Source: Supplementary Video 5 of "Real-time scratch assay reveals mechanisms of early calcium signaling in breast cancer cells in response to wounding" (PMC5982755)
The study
The authors scratch confluent monolayers of human breast cells with a motor-driven, fire-polished glass pipette while imaging them on a confocal microscope, and test what controls intracellular calcium after wounding.

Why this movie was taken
It belongs to a set comparing calcium sources in MCF-7 breast cancer cells. Here both are depleted: 2 µM thapsigargin, which blocks the SERCA pump and empties endoplasmic reticulum stores, and calcium-free medium with 100 µM EGTA. Left panel: the calcium indicator Fluo-4 (green, brighter when cytosolic calcium rises). Right panel: transmitted light image of the same field, showing the monolayer and the dark, tapered pipette, which is moved along the X direction to make the scratch. 10x objective, field about 1.3 mm wide, 200 frames 2 s apart; the clock (minutes:seconds) runs from 00:00 to 06:38. Scale bars 200 µm.

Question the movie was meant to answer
With both internal stores and external calcium depleted, does Fluo-4 fluorescence change after the scratch, and if so where and for how long?

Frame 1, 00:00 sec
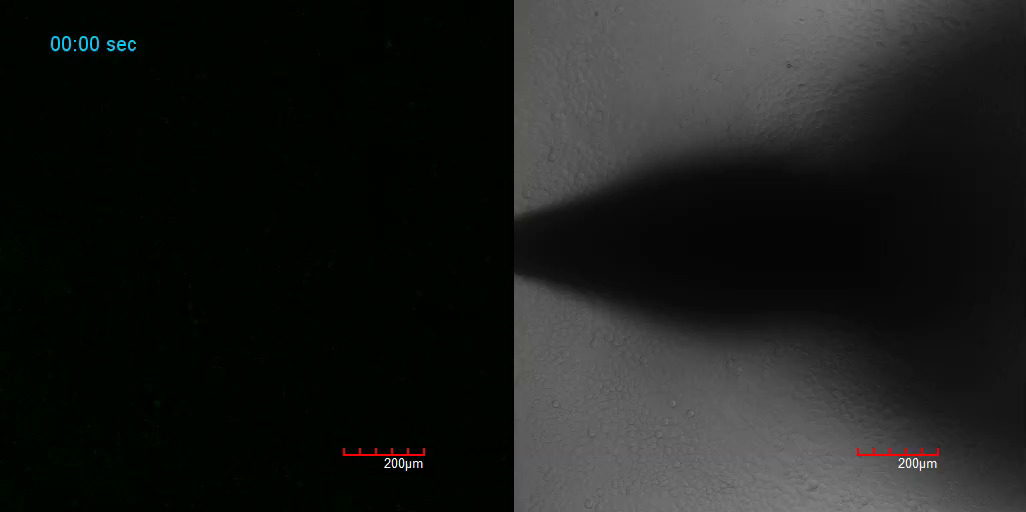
The system is a confluent sheet of MCF-7 breast cancer cells, an epithelial layer that normally keeps cytosolic calcium near 100 nM, roughly ten-thousand-fold below the medium. Plasma membrane pumps and exchangers expel calcium, while SERCA loads it into the endoplasmic reticulum. In other epithelia, a scratch raises calcium in two ways: ions flood through torn membranes, and ATP leaking from damaged cells activates P2Y receptors on neighbours, so IP3 opens ER channels and a wave spreads outward, sometimes helped by gap junctions. Here EGTA should remove the inward gradient, and thapsigargin should let the ER leak empty without refilling. Any remaining rise would therefore point to incomplete depletion or another pool, such as mitochondria or acidic organelles.

At this moment the cells are at rest, with low cytosolic calcium: Fluo-4 is almost dark, apart from faint specks and a slight haze. Any calcium released by thapsigargin has probably already been cleared, although darkness alone cannot prove the stores are empty. In transmitted light the sheet looks continuous with no visible wound, but the pipette's shadow hides the central band and its tip reaches the edge of the field, so the cells beneath cannot be judged.

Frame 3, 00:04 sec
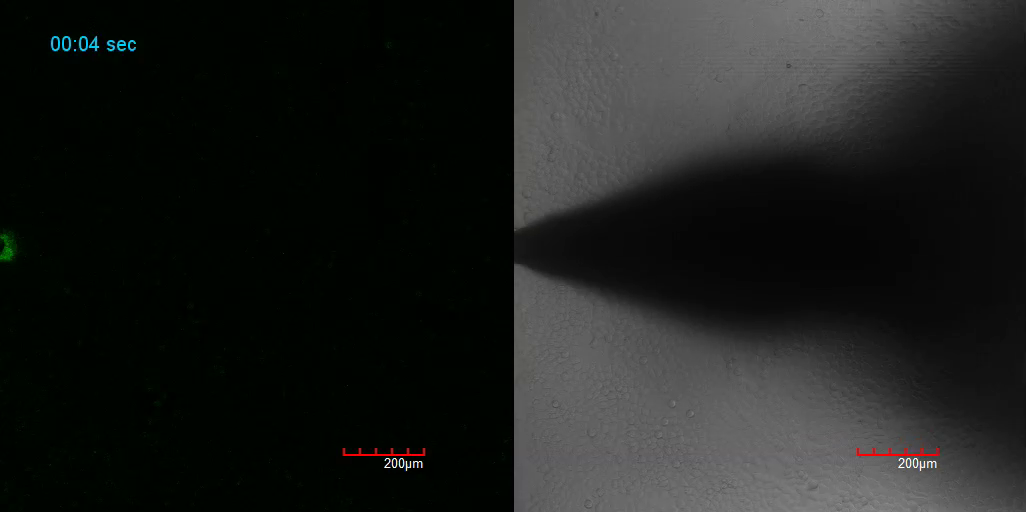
The cells under the pipette tip are the first to respond. Within one 2 s interval a patch roughly 40 by 70 µm, probably only a few cells across, turns Fluo-4 bright, while it was still dark at 00:02. The bright cells form a crescent around a dark notch at the tip. The pipette's outline also narrows there, so the glass has probably been lowered or shifted onto the sheet.

The timing and place fit a mechanically triggered calcium rise in pressed or torn cells. With EGTA outside, influx through ruptured membranes should be small, so the calcium may come from incompletely emptied ER, mitochondria or lysosomes. Residual medium calcium is another possibility, and squeezed cells piling dye-filled cytoplasm into the focal plane could add brightness without any calcium rise.

Cells beyond the patch remain dark, so no wave has spread yet. The patch meets the field edge, so its full extent is unknown, and no cleared track is visible yet.

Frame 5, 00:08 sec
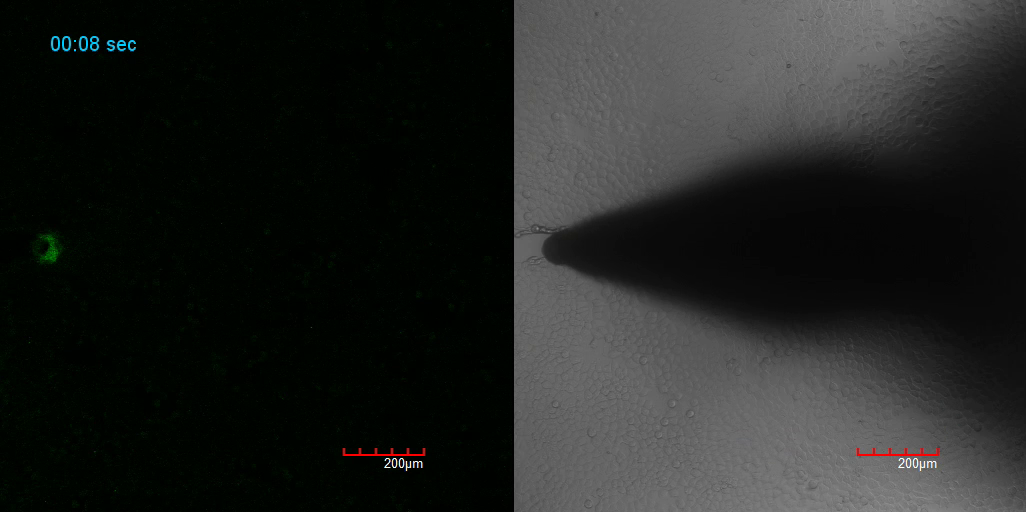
The pipette is now tearing the MCF-7 sheet, and the bright Fluo-4 signal stays with the moving tip instead of spreading through the tissue. Tip and crescent advance together about 100 µm in 4 s, leaving a lane roughly 65 µm wide. Cells along one margin are peeled into a rolled ridge, with smaller fragments on the other, so cell-cell and substrate contacts are failing.

The crescent keeps about the same size, and the wound margins it has passed are already dark. In other epithelia with calcium available, edge cells usually stay bright for many seconds and pass a wave outward. Here, probably, only cells being crushed brighten, briefly, from residual calcium, or the tip is pushing along a heap of detached, dye-filled cells. The travelling crescent strengthens that second explanation, though it does not exclude calcium release. Dark margins could also reflect dye lost through torn membranes, but the intact rows beyond are dark too, so no intercellular wave is detectable so far.

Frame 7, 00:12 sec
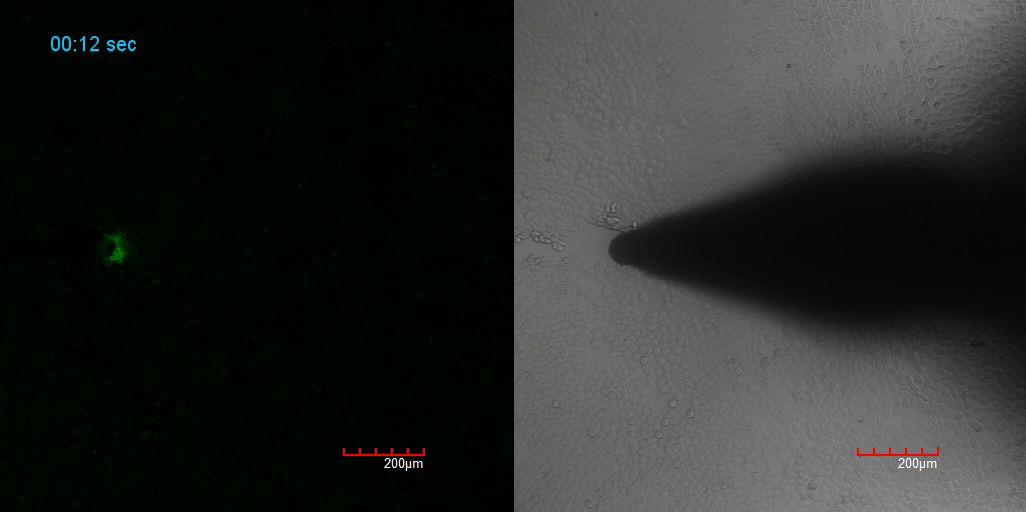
The MCF-7 sheet keeps tearing locally, without any detectable calcium signal passing to intact neighbours. The tip advances steadily at about 40 µm/s, and the Fluo-4 crescent travels with it, still about 70 µm across. Cells first wounded about 8 s ago lie beside a dark margin. In other epithelia, ATP-driven waves often spread at 10-30 µm/s and would probably have crossed several cell rows by now, which fits a lack of releasable calcium here.

The peeled ridge breaks into rounded clumps and drops behind the tip, while a fresh strand of cells is thrown up beside it, so the sheet fails in pieces as contacts give way. The abandoned clumps are dark. This weakens the idea that heaped, dye-filled cells alone make the crescent, unless they have lost dye or lie out of focus. A brief residual calcium rise in crushed cells remains possible, but such a constant shape could also include light scattered by the glass.

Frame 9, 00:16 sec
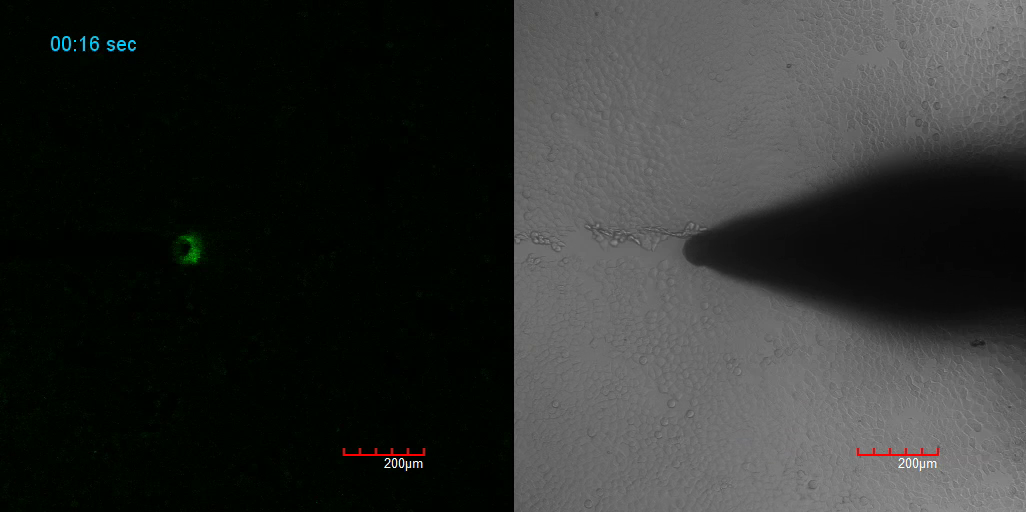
The MCF-7 cells still respond only where the glass tears them. The tip moves on about 200 µm, and the Fluo-4 crescent stays on its leading side while becoming about a third brighter overall and slightly larger; margins wounded seconds earlier and intact rows beyond remain dark.

At this speed, any one cell is within the crescent for only a second or two. With SERCA blocked, surviving cells would probably clear a calcium rise more slowly, relying on plasma membrane pumps and exchangers. Such rapid loss better fits cells rupturing and losing dye and calcium into the EGTA medium, being pushed along with the tip, or an optical effect of the glass. A crescent that gains signal as it travels fits dye-filled material collecting under the tip, although firmer pressing or better-loaded cells could also explain it.

The sheet peels along one margin as a strand, first drawn taut, then crumpling into a ridge about 300 µm long. EGTA should weaken calcium-dependent E-cadherin adhesion, yet these cells hold together, so some junctions probably survive. Missing contacts therefore seem an unlikely sole reason for the absent wave.

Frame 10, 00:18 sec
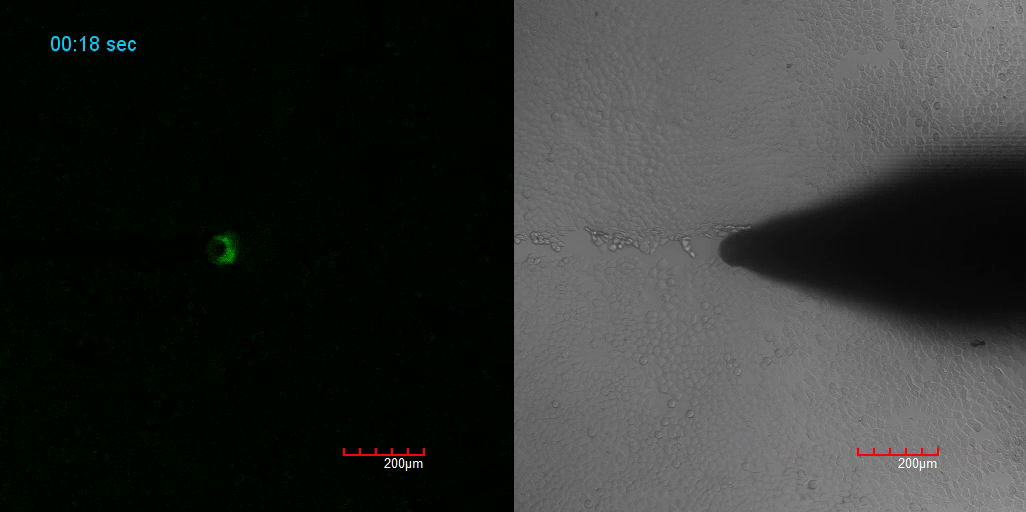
The MCF-7 cells lose any visible Fluo-4 signal within one 2 s interval of the tip passing, so the response still has no lasting or spreading phase. The tip advances another 90 µm or so, and the crescent moves with it at about the same size. The place it occupied at 00:16 is now dark, as are the rows beside it.

The sheet leaves a clump roughly 60 µm long in the lane just vacated by the tip, while a new strand is drawn tight along one margin. The clump probably holds cells torn loose moments ago, yet it shows no detectable Fluo-4. If the crescent were heaped, dye-filled cells, such a fragment might be expected to stay bright, unless its membranes have ruptured and leaked dye or it lies out of focus. That leaves a brief residual calcium rise in cells being crushed, followed by dye loss, or fluorescence collected by the glass; this interval cannot separate them.

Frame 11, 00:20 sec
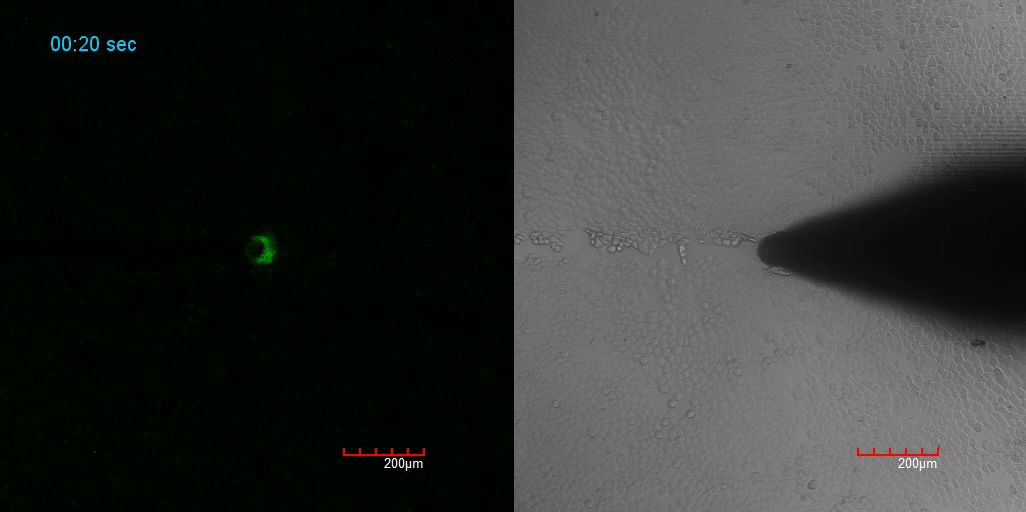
The MCF-7 sheet is still failing mechanically without passing a detectable calcium signal outward. The tip advances nearly 100 µm and the Fluo-4 crescent goes with it. The crescent lies wholly within the footprint of the blunt tip, on the advancing side of a dark centre that is probably the contact point, so it marks cells being pressed and sheared under the glass, or material held there.

The sheet now also peels along the opposite margin, where a short flap appears beside the tip. The strand drawn tight at 00:18 has slackened into rounded cells, still tethered toward the glass. This probably reflects elastic recoil and cortical contraction after substrate contacts fail, and it shows some cell-cell junctions surviving EGTA.

The rounded cells give no clear Fluo-4 signal. The flap, almost against the crescent, shows a weak signal that is far below it and may partly be its halo. Tearing and detachment alone therefore do not produce a crescent-like rise; direct compression, with residual calcium release or optical enhancement by the glass, remains plausible. Cells wounded about 16 s ago still border dark, intact rows.

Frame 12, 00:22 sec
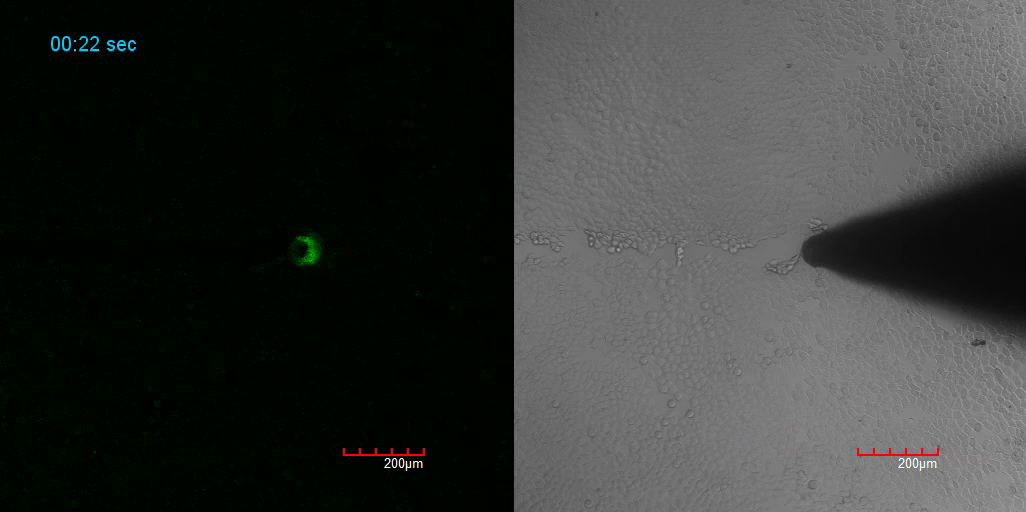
The MCF-7 sheet now tears along both margins, and its cells still send no detectable calcium signal outward. The flap seen at 00:20 has been pulled off its substrate into a clump roughly 70 µm long, tethered to the glass by a narrow strand, while another clump of cells piles up against the opposite side of the tip. Cohesion and tethering under load suggest that some junctions, or at least entangled membranes and cytoskeleton, still bear force in EGTA.

The Fluo-4 crescent moves about 110 µm with the tip at similar size. The flap's cells show only a faint trace, slightly above the intact rows and far dimmer than the crescent. They therefore probably retain dye, and peeling does not give them a crescent-like rise. Intact rows stay dark about 18 s after first contact.

The retreating shadow also exposes cell-free gaps in the sheet that the tip has not touched. These could hinder gap-junction spread locally, but hardly explain silence across intact rows elsewhere.

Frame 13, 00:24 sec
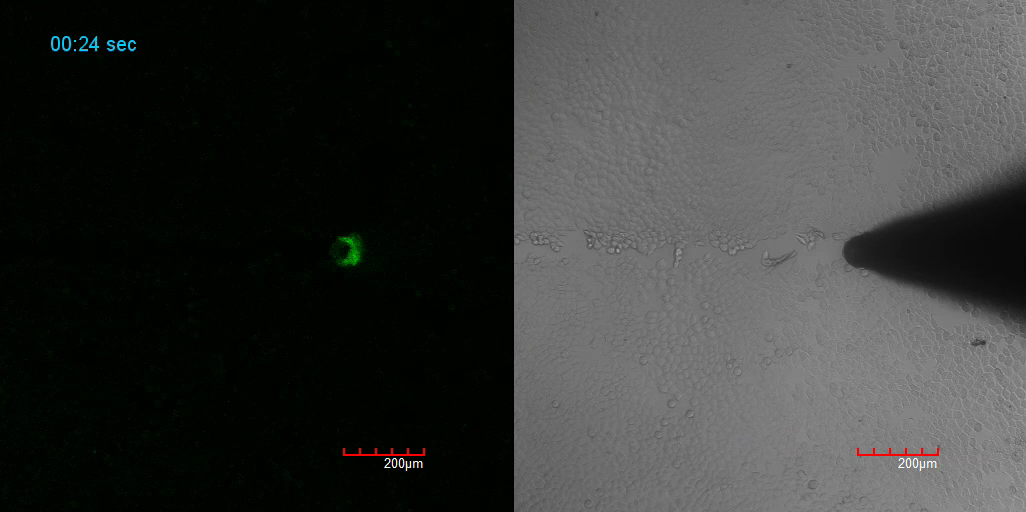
The MCF-7 sheet releases both torn pieces from the glass, and again the strong Fluo-4 signal leaves with the tip rather than staying with the injured cells. The flap tethered at 00:22 has lost its link and stayed almost in place as a slim, bent strand about 85 µm long. The opposite clump has dropped into the lane as a looser group. The narrow strand probably snapped or slid off as the tip advanced about 105 µm, letting stored tension relax.

The crescent brightens slightly further as it moves. The two freed pieces differ: the flap keeps a faint trace a little above the intact rows, so its cells probably still hold dye, whereas the clump that was pressed beside the glass 2 s earlier is darker than the rows and may have lost dye or lie out of focus. Any compression-driven calcium rise must therefore be very brief, or lost with dye through broken membranes in the worst-damaged cells; fluorescence collected by the glass also remains possible. The vacated lane is darker than the faint haze over intact rows, which suggests that neighbours still hold dye and stay at low calcium, about 20 s after first contact.

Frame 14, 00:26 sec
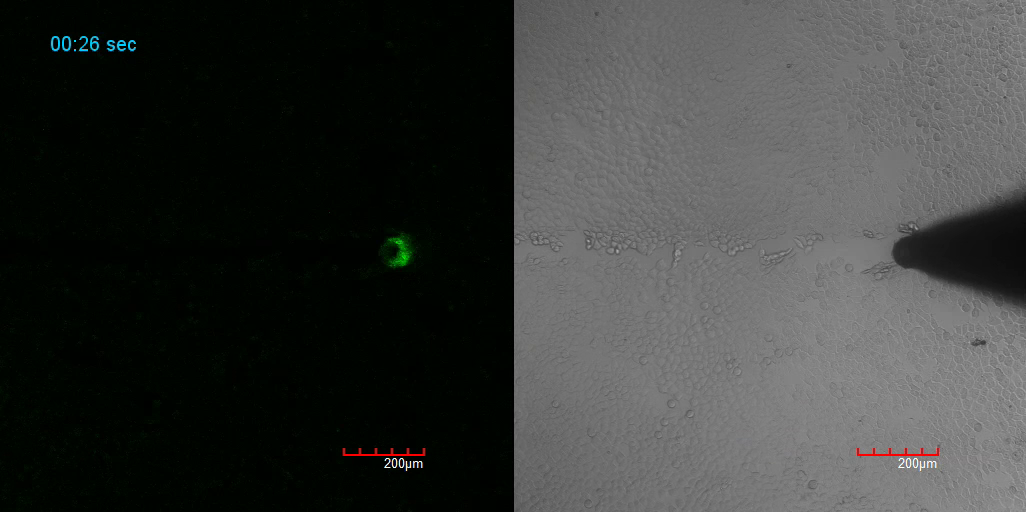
The MCF-7 sheet again peels along both margins, and its cells still show no strong Fluo-4 response that outlasts contact with the glass. As the tip advances about 125 µm, a new strand roughly 90 µm long is pulled from one margin and stays joined to the glass, while a compact clump is pushed up against the opposite side. Repeated peeling and tethering suggest that cell-cell cohesion can still exceed grip on the substrate here. Cohesion is uneven, though: a rounded cell that lay beside the tip at 00:24 stays behind alone, near the start of the new strand.

The crescent keeps pace and brightens slightly. The new strand carries a faint trace above the intact rows, and the clump against the glass a little more, partly from the crescent's halo; both are far below the crescent. These cells therefore probably keep their dye, which makes dye loss a weaker explanation for their low signal. The place the crescent has just left is dark. This adds to the case that peeling does not trigger a large calcium rise in these depleted cells. Intact rows also stay dark about 22 s after first contact.

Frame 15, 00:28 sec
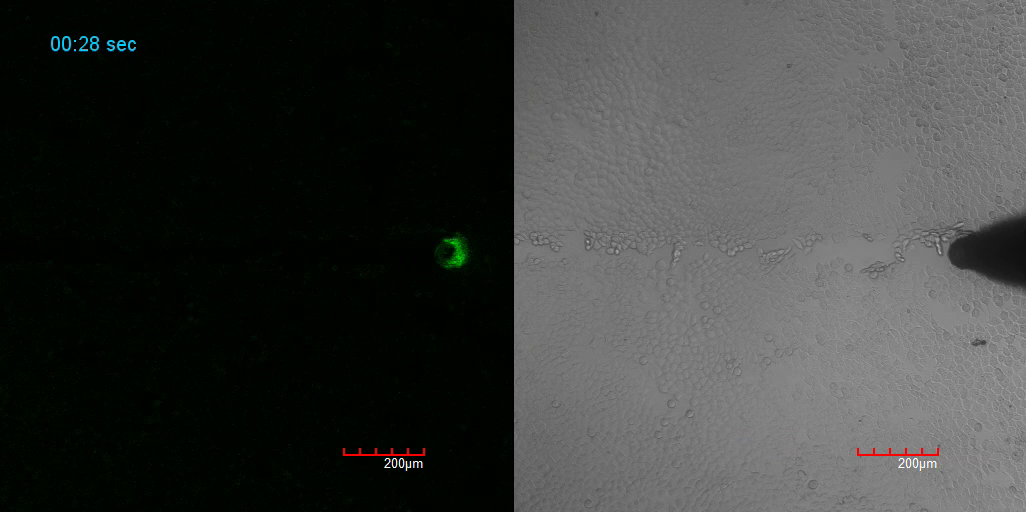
The MCF-7 sheet now fails as one large piece, and its strong calcium signal still does not outlast contact with the glass. Over about 140 µm of tip travel, faster than in earlier intervals, the compact clump beside the glass is succeeded by a torn band roughly 180 µm long. Its cells are drawn out along the pull, with one end still at the glass and the other bent across the lane. This suggests that many cells remain linked when their grip on the substrate fails. The strand on the opposite margin has lost its tether to the glass and stays almost in place, so its link probably slipped or broke.

The Fluo-4 crescent has grown gradually: since 00:08 its area has increased by about 60% and its total signal has slightly more than doubled. A response renewed in each new patch of depleted cells would not be expected to build up like this, so dye-filled material collecting at the tip is a good candidate, although tip pressure and local dye loading could also change along the path. The long band shows only a faint trace above the intact rows, although its cells are strongly stretched. They probably hold dye, which argues against stretch or detachment alone causing a large calcium rise. Intact rows remain dark about 24 s after first contact.

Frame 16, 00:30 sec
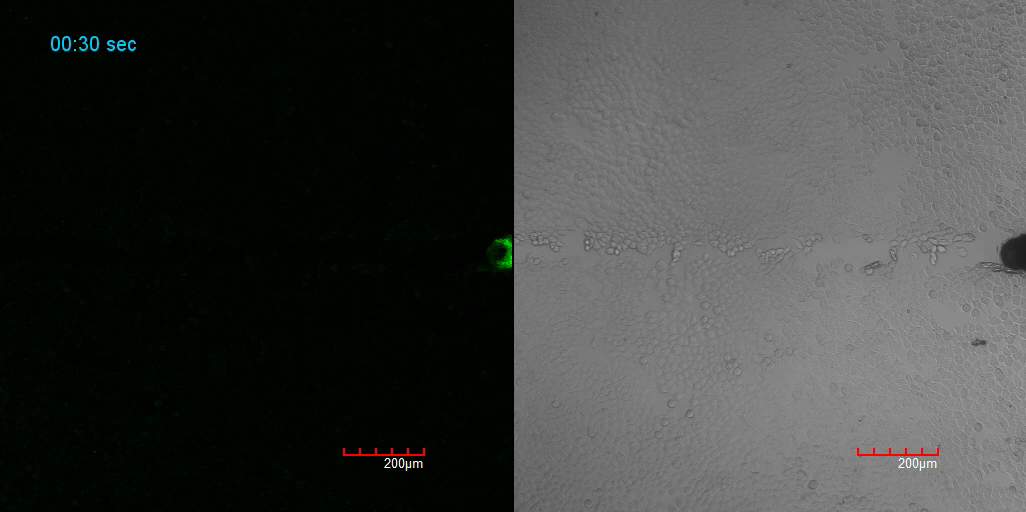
The MCF-7 sheet lets go of the long torn band, whose cells recoil without any marked calcium rise. At 00:28 they were drawn out toward the glass. Two seconds later, after about 135 µm of tip travel, the freed band lies slack along the margin as plumper cells, with one cell alone in the lane. Such rapid shape recovery is probably mostly elastic, from cortex and cytoskeleton, and linked cells suggest that some junctions outlast detachment. On the opposite margin, a new strand at least 110 µm long is drawn taut beside the glass, so grip on the substrate is now failing there.

The Fluo-4 crescent again goes with the tip, now cut off by the field edge. The recoiled band keeps the faint trace it carried while stretched, slightly above the intact rows, so its cells probably still hold dye and release from tension adds no clear calcium signal. The lane now nearly spans the field, yet intact rows along it remain dark, about 26 s after first contact.

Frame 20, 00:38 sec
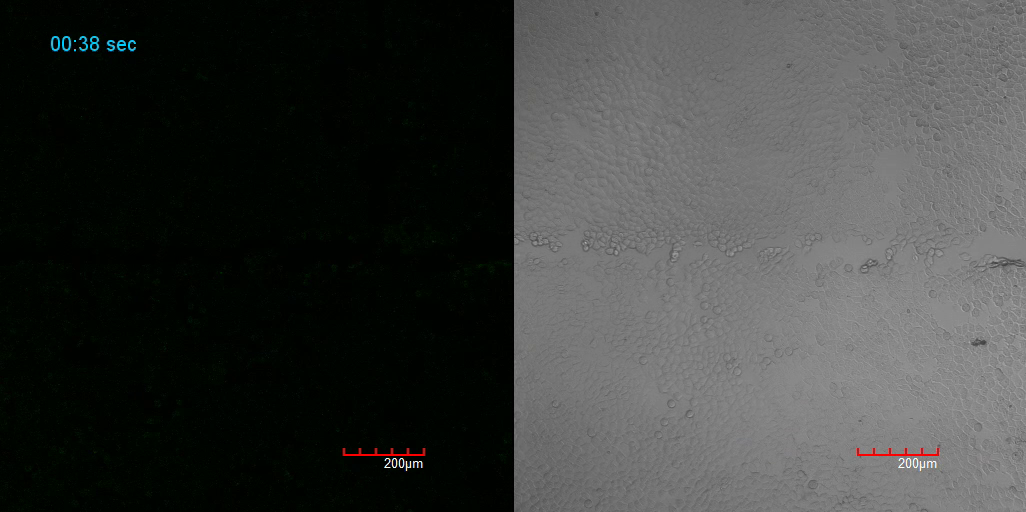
The MCF-7 sheet is now wounded across the whole field, and its cells return to near-baseline Fluo-4 as soon as the glass leaves. The crescent and the pipette disappear together by 00:32, with no bright edge and no wave. A faint trace persists in the freed band, the drawn-out strand and other peeled cells along the margins, roughly twice the level of intact rows once the empty lane's level is subtracted. Those cells therefore keep dye, and either their calcium is slightly raised or they are simply thicker where they are heaped.

The freed band is still slackening: after the fast recoil, its overhanging cells shorten and become less rounded over several seconds, so a slower viscous relaxation has begun. The opposite strand stays narrow and extended out of the field, so it may still be under tension or caught beyond view. The lane does not narrow, as expected before migration could begin.

Intact rows stay dark about 34 s after first contact, supporting a lack of releasable calcium. The crescent's exit with the glass leaves brief compression and an optical contribution unresolved.

